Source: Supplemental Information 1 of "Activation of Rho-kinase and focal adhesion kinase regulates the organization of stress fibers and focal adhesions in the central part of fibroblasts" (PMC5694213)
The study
The author uses cultured mouse fibroblasts lacking FAK (FAK-/-, from a mouse embryo also null for p53) to ask what part FAK plays in the stress fibers and focal adhesions that depend on Rho-kinase. Rho-kinase is blocked with the inhibitor Y-27632 and then reactivated by washing the drug out.

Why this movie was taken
FAK-/- cells were transfected with GFP-FRNK, the FAK-related non-kinase, which has no kinase domain and is used as an inhibitor of FAK signalling. The GFP signal (greyscale, bright) labels focal adhesions. Cells on glass were treated with Y-27632 (10 µM) for 1 h, washed with fresh medium, and filmed live by total internal reflection fluorescence microscopy, which shows the cell-substrate interface. Single panel; the printed clock runs from 0 min (after the 1 h treatment) to 75 min, 76 frames, so about 1 min per frame. No scale is given.

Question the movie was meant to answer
Do focal adhesions at the periphery or in the center of these cells change in number, size or shape, or not, after the Rho-kinase inhibitor is removed?

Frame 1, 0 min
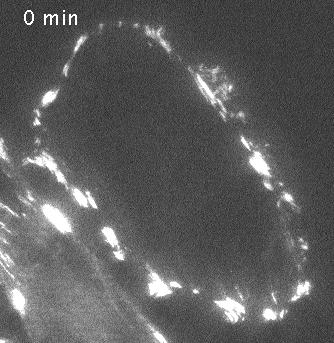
The bright patches are focal adhesions, where integrin clusters grip the glass and couple to actin through talin, vinculin and paxillin. GFP-FRNK lacks a kinase domain but keeps FAK's focal adhesion targeting region, so it marks these plaques; with no FAK here to displace, it may act mostly as a marker. Rho-kinase normally keeps myosin II active by phosphorylating its light chain and inhibiting myosin phosphatase. The resulting pull along stress fibers enlarges and stabilizes adhesions. Washing out Y-27632 should restore that pull, testing whether adhesions can rebuild without FAK.

At this moment the main cell holds on almost entirely by its rim: adhesions outline it, while its broad center has no distinct plaques even though TIRF would show any at the glass. Many rim plaques are large and elongated along the edge, which suggests that peripheral actin bundles still load them. In other fibroblasts, Rho-kinase inhibition removes central stress fibers and adhesions while peripheral ones persist, probably supported by myosin light chain kinase. Central loss probably happened here too, but no pre-drug frame confirms it. Finer, irregular clusters lie just outside one long side, perhaps a small protrusion. A neighboring cell, partly in view, also has large plaques and thin streaks.

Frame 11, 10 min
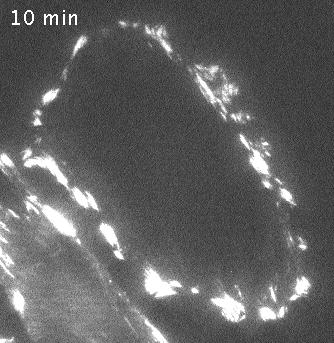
The rim adhesions are reinforcing while the main cell's center remains bare. Plaques along its lower edge have become broader and more continuous by 10 min, and the neighbor's largest plaque has lengthened along the cell edge, with small plaques becoming clearer at its end. Focus softens midway, but both endpoints are sharp, so the growth is probably real. As Y-27632 leaves, Rho-kinase probably raises myosin II activity and pulls on existing adhesions; stretched talin then recruits vinculin and more plaque protein. Myosin itself is not visible, so this remains an inference.

The main cell also assembles a new rim adhesion: at its corner next to the neighbor, where no distinct plaque stood at 0 min, a small one is clear by 8 min and brighter by 10 min. Small clusters outside the long side multiply and spread slightly outward, supporting the earlier guess of a protrusion making nascent adhesions. Turnover continues too, as the weakest dots at the narrower upper end fade. Integrin clusters can therefore assemble here without FAK, but so far only along the rim. No plaques have formed centrally, though ten minutes may be too early to judge whether they can.

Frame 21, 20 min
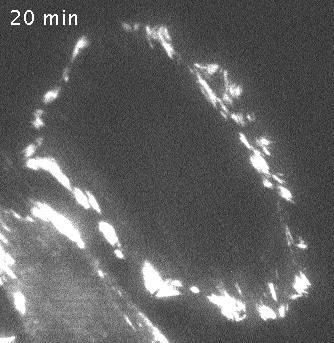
The neighboring cell gives the best evidence so far that contractility is returning. The plaque at the tip of its edge nearest the main cell thins into streaks by about 13 min and is essentially gone by 15 min, and the strands linking it to the large plaque fade next. The small plaques beside that large plaque merge into it, while its opposite end extends along the edge. Probably myosin II, reactivated as Rho-kinase recovers, pulled this tip free, shifting load onto the large plaque, which grew and slid along the pulling direction. Ordinary edge retraction could look the same. On the neighbor's opposite margin, cut off by the edge of view, thin adhesion streaks begin to thicken from about 17 min.

The main cell's rim gains slightly overall. Its new corner plaque enlarges and lengthens, so that assembly was not transient, and plaques on the far upper rim send short prongs inward, while the faint dots at the narrow end dim further. In the small protrusion on its long side, scattered clusters condense into fewer, more linear plaques, as nascent adhesions do when they mature or disassemble. At 20 min its center still has no plaques, so recovery remains confined to the periphery.

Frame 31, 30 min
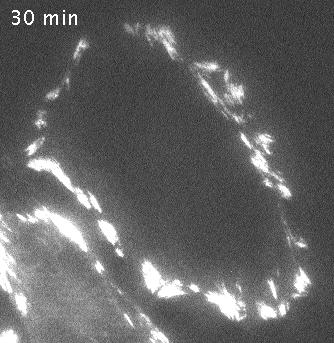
The main cell is reshaping one of its large anchors while most of its rim plaques hold position. At the bend between its neighbor-facing side and lower edge, a cleft deepens through the large plaque until by 30 min two arms, one along each side, are almost separate. Actin bundles running along the two edges probably pull the integrin clusters apart in their own directions. The center is still bare at 30 min. If Rho-kinase activity is back, which this label cannot show, existing peripheral anchors may be carrying the restored load while new central adhesions fail to assemble. Without FAK-expressing cells alongside, that failure cannot yet be pinned on FAK loss.

Small adhesions continue to remodel. Along the long side, one outer cluster fans into short streaks while a weak spot nearby fades, and plaques on the upper edge nearer the neighbor become thinner and dimmer.

The neighbor reinforces its grip on both sides. Adhesion streaks on its opposite margin, cropped by the edge of view, thicken strongly, covering about half again as much area as at 20 min. Its large plaque extends along the edge away from the end that lost its tip, as a small plaque farther along brightens and enlarges, while small streaks beyond the other end strengthen and begin to join it. Tension along edge-parallel actin bundles could drive this growth, though edge movement may contribute.

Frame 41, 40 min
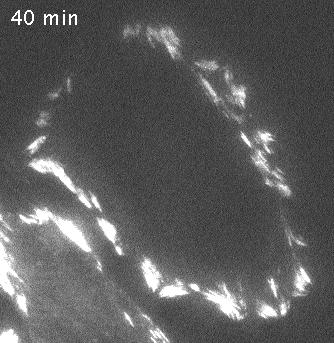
The main cell is now letting go of its weakest anchors while its strongest ones hold. At the narrow upper end, a distinct plaque on the side nearer the neighbor dims from about 33 min and is gone by 40 min; the small plaques below it fade and shift slightly inward. Probably the cell edge there is retracting or losing traction, so integrin clusters disassemble. Dimming elsewhere means less: after staying steady for over half an hour, the whole field fades together from about 35 min, the neighbor's diffuse signal by about a quarter, which fits a change in focus or illumination better than disassembly. The complete loss of one plaque beside survivors is real turnover.

The plaque at the bend between the neighbor-facing side and lower edge finishes dividing, leaving two anchors with a clear gap. The large lower plaques stay anchored, though several now resolve into parallel streaks, perhaps separate actin-bundle attachments made visible as signal saturation eases.

In the neighbor, the small plaque that had enlarged by 30 min thins to a faint streak, so that growth was transient. The large plaque beside it persists and advances slightly toward it, and small streaks beyond its other end join it into one chain. At 40 min the main cell's center remains bare: remodeling continues, but without central adhesion recovery.

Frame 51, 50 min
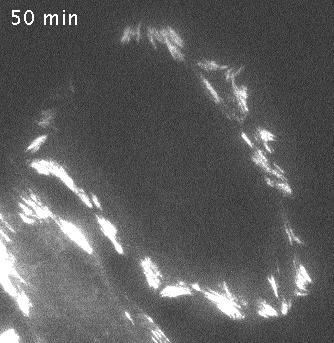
The neighboring cell is now building new adhesions at the end of its large plaque that faces away from the thinned streak, next to the main cell. A faint haze of GFP-FRNK spreads beyond the old cluster from about 42 min, short streaks appear in it by 45 min, and by 50 min they form a fan of roughly parallel plaques. Probably a thin protrusion, driven by actin polymerization, brought fresh membrane to the glass; nascent integrin clusters then lengthened along actin bundles under tension. The faint streak at the plaque's other end is lost by about 45 min, so this edge is redistributing its grip.

The main cell completes its release at the narrow upper end, where two weak plaques almost vanish. On the far upper edge, small plaques sharpen into streaks and one extends outward, so this rim can still remodel and assemble adhesions. Its large lower plaques hold, and its center remains bare at 50 min. Adhesion assembly without FAK is thus clearly possible, but here it stays peripheral.

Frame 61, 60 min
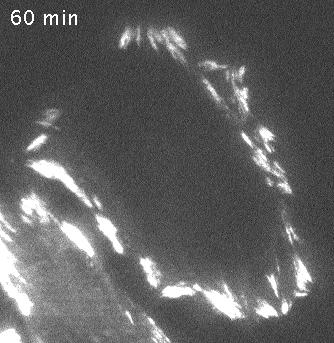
The neighboring cell is consolidating the adhesions it just built. The fan of parallel plaques holds its layout until about 57 min, then compacts quickly: its lower, outer streaks fade while the remainder gathers into a denser cluster by 60 min. Probably the protrusion has stopped or begun to withdraw, and actomyosin tension draws some integrin clusters together while others disassemble, though membrane retraction alone could do this. The large plaque shifts slightly along the edge, away from the fan, and the bridge between them thins, consistent with a pull toward the rest of the cell. A faint spot appears off its leading end from about 55 min, perhaps a new small adhesion. On the neighbor's opposite margin, adhesions keep enlarging and fuse into a broad, nearly continuous band.

The main cell rebuilds grip on both sides of the stretch of rim it released. The last trace within the gap disappears, but at one end a dim cluster above the corner plaque brightens and lengthens into streaks, and at the other the far upper plaques enlarge, the nearest one growing inward. The two anchors thus extend roughly toward each other, as they would if an actin bundle spanning the gap now loaded both; no such bundle is labeled. Its large lower plaques stay anchored. The center is still bare an hour after washout, which makes slow recovery a less likely explanation, but does not isolate FAK as the cause.

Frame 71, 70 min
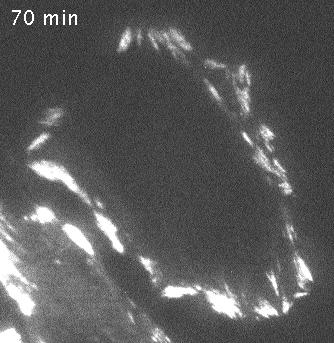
The neighboring cell finishes compacting its new adhesions: the fan gathers into one dense oval plaque by about 67 min, its outer margin drawing back toward the cell body and leaving a few small remnants. The bridge to the large plaque then fades, so the edge appears to rest on two separate anchors. This strengthens the case for a withdrawing protrusion, with actomyosin probably pulling streaks together while outlying integrin clusters disassemble.

Beneath this cell, away from its edge, a small spot appears at about 62 min and stays put through 70 min, growing steadily brighter without elongating. It could be a nascent adhesion that gathers plaque protein but is not pulled out along an actin bundle; a vesicle near the membrane could look similar.

The main cell trims weaker parts of its grip: at the bend between its neighbor-facing side and lower edge, the side arm of the divided plaque shrinks and loses much of its lower half, and a small plaque farther up the same side shrinks. The arm on the lower edge persists. The whole field, including the neighbor's diffuse signal, dims by about a fifth late in this interval; an earlier dip of this kind largely reversed, so focus or illumination explains the far rim's dimming better than bleaching. Its large plaques hold and its center stays bare, so remodeling remains peripheral.

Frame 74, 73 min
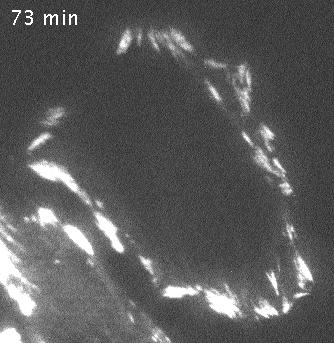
The neighboring cell keeps drawing in the edge it has just withdrawn. Its compacted plaque shifts a little toward the cell body and the large plaque, step by step through 73 min, leaving the small outer remnants more clearly separated. The plaque is probably sliding as focal adhesions do at retracting edges in other fibroblasts: integrins and plaque proteins leave the outer end while new ones join the inner end under actomyosin pull. The large plaque itself stays put, so this is a local adjustment rather than a shift of the whole edge. A small plaque just beyond its far end becomes clearer.

The small spot beneath this cell has now stayed in place for about eleven minutes without elongating, and remains much brighter than when it appeared. That is long for a nascent adhesion, which usually matures or disassembles within minutes; the gain in signal favors a small contact that gathers protein without being stretched, but a tethered vesicle remains possible.

The main cell is essentially unchanged, with its rim anchored and its center bare. Over these three minutes it shows no late central recovery.

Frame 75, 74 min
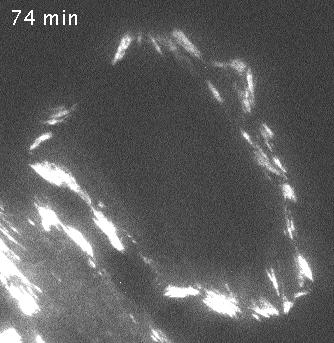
Both cells now redistribute their peripheral grip far more than in the preceding minutes. In the main cell, the side arm of the plaque at the bend nearly vanishes, completing its earlier trimming, while the lower-edge arm stays. The anchors flanking the bare stretch of upper rim lengthen toward each other, narrowing the gap by about a sixth; plaques along the far rim merge or resolve into new streaks, and on the lower part of the long side adhesions brighten and lengthen along the edge. Integrin clusters are probably disassembling at some sites and growing along loaded actin bundles at others. Sharper focus could reveal streaks, but not rearrange plaques this way. So much change in one clock minute suggests a longer gap between these frames, so I would not infer rates.

The neighbor's compacted plaque sends a thin spike outward and is again bridged to the large plaque, so the edge has stopped simply withdrawing. Small adhesions strengthen beyond the large plaque's other end. The spot beneath this cell is gone from its place, with only a faint streak some distance away, so it either dispersed or moved.

The main cell's center remains bare.

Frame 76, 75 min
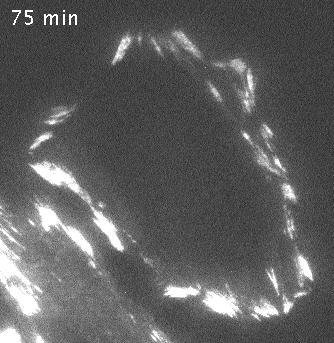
Both cells hold their adhesions essentially unchanged over this last minute. In the neighbor, the compacted plaque keeps its outward spike and its bridge to the large plaque, and the main cell's rim plaques stay in place. Such stability makes the large rearrangement at 74 min look even more like a gap in the recording than a sudden burst of remodeling.

At 75 min the main cell's center is still bare. Across the movie, peripheral adhesions grew, split, slid and disappeared, so these FAK-null cells can still assemble and remodel adhesions, probably under actomyosin tension. They did not build distinct central plaques after washout. Lack of FAK signalling may explain this, but FRNK could also interfere by occupying adhesion partners such as paxillin, and Rho-kinase recovery is not measured here. Comparison with FAK-expressing cells, and with FAK-null cells lacking FRNK, would be needed to separate these.

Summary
Focal adhesions couple integrins on the glass to actin, and Rho-kinase normally keeps myosin II pulling on them. After Y-27632 washout, these FAK-null cells remodeled their grip along the rim. At 0 min, GFP-FRNK marked plaques around the main cell's rim and none in its center. By 8-10 min a new plaque formed at its corner, and by 30 min the lower rim and the neighbor's largest plaque had enlarged, probably as actomyosin tension returned. From 20 to 40 min the plaque at the bend split; one arm shrank later and nearly vanished at 74 min. From 33 to 50 min the main cell lost weak plaques at its narrow end, then rebuilt both flanks of the gap. The neighbor built a fan of new adhesions by 50 min, compacted it by about 67 min, and steadily enlarged the adhesions on its opposite margin from about 17 min. A large rearrangement at 74 min probably reflects a recording gap; 75 min was stable. The main cell's center stayed bare throughout. Assembly, growth and loss thus continue without FAK, but myosin activity and drug washout were not measured.

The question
Peripheral adhesions changed in size and shape; central ones did not appear. In the main cell, the bright area of lower rim plaques grew by roughly half between 0 and 30 min while the neighbor's diffuse signal barely changed; later some plaques split, shrank or vanished. Number changed locally in both directions, but a rough count of separate rim plaques stayed near 40-50, with no overall increase; saturation limits this count. No new plaque stood out in the center at any time tested from 0 to 75 min. Whole-field dips around 42 and 72 min partly reversed, so they look like focus or illumination rather than adhesion loss. The movie answers clearly for this cell's center, but only partly for the question: one whole cell is visible, the neighbor is cropped, and no control shows which rim changes came from washout or whether FAK loss, FRNK or incomplete Rho-kinase recovery kept the center bare.

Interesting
First, after plaques between them disappear by 50 min, the anchors flanking the bare stretch of rim lengthen toward each other, gradually from about 50 min and further at 74 min. A peripheral actin bundle spanning the gap may have transferred load to them. I am confident of the pattern, less of the cause. Imaging F-actin with traction force microscopy, then cutting the bundle by laser, would test it.

Second, the main cell's long side keeps an inner plaque behind an outer row of adhesions throughout, but the plaque shrinks from both ends to a short remnant by 75 min. The cell may have protruded past an older anchor and dismantled it only slowly, either because turnover is slow without FAK or because FRNK stabilizes adhesions, as it does in cells under genotoxic stress [PMC10082854]. The arrangement is clear, the explanation speculative. A membrane marker and plaque lifetimes, with and without re-expressed FAK and FRNK, would help.

Third, the neighbor's small spot lasts from about 62 to 73 min, brightening without elongating, then is gone from its place. It could be a stalled adhesion or a vesicle; I am unsure. Two-color TIRF with paxillin and a vesicle marker would distinguish them.

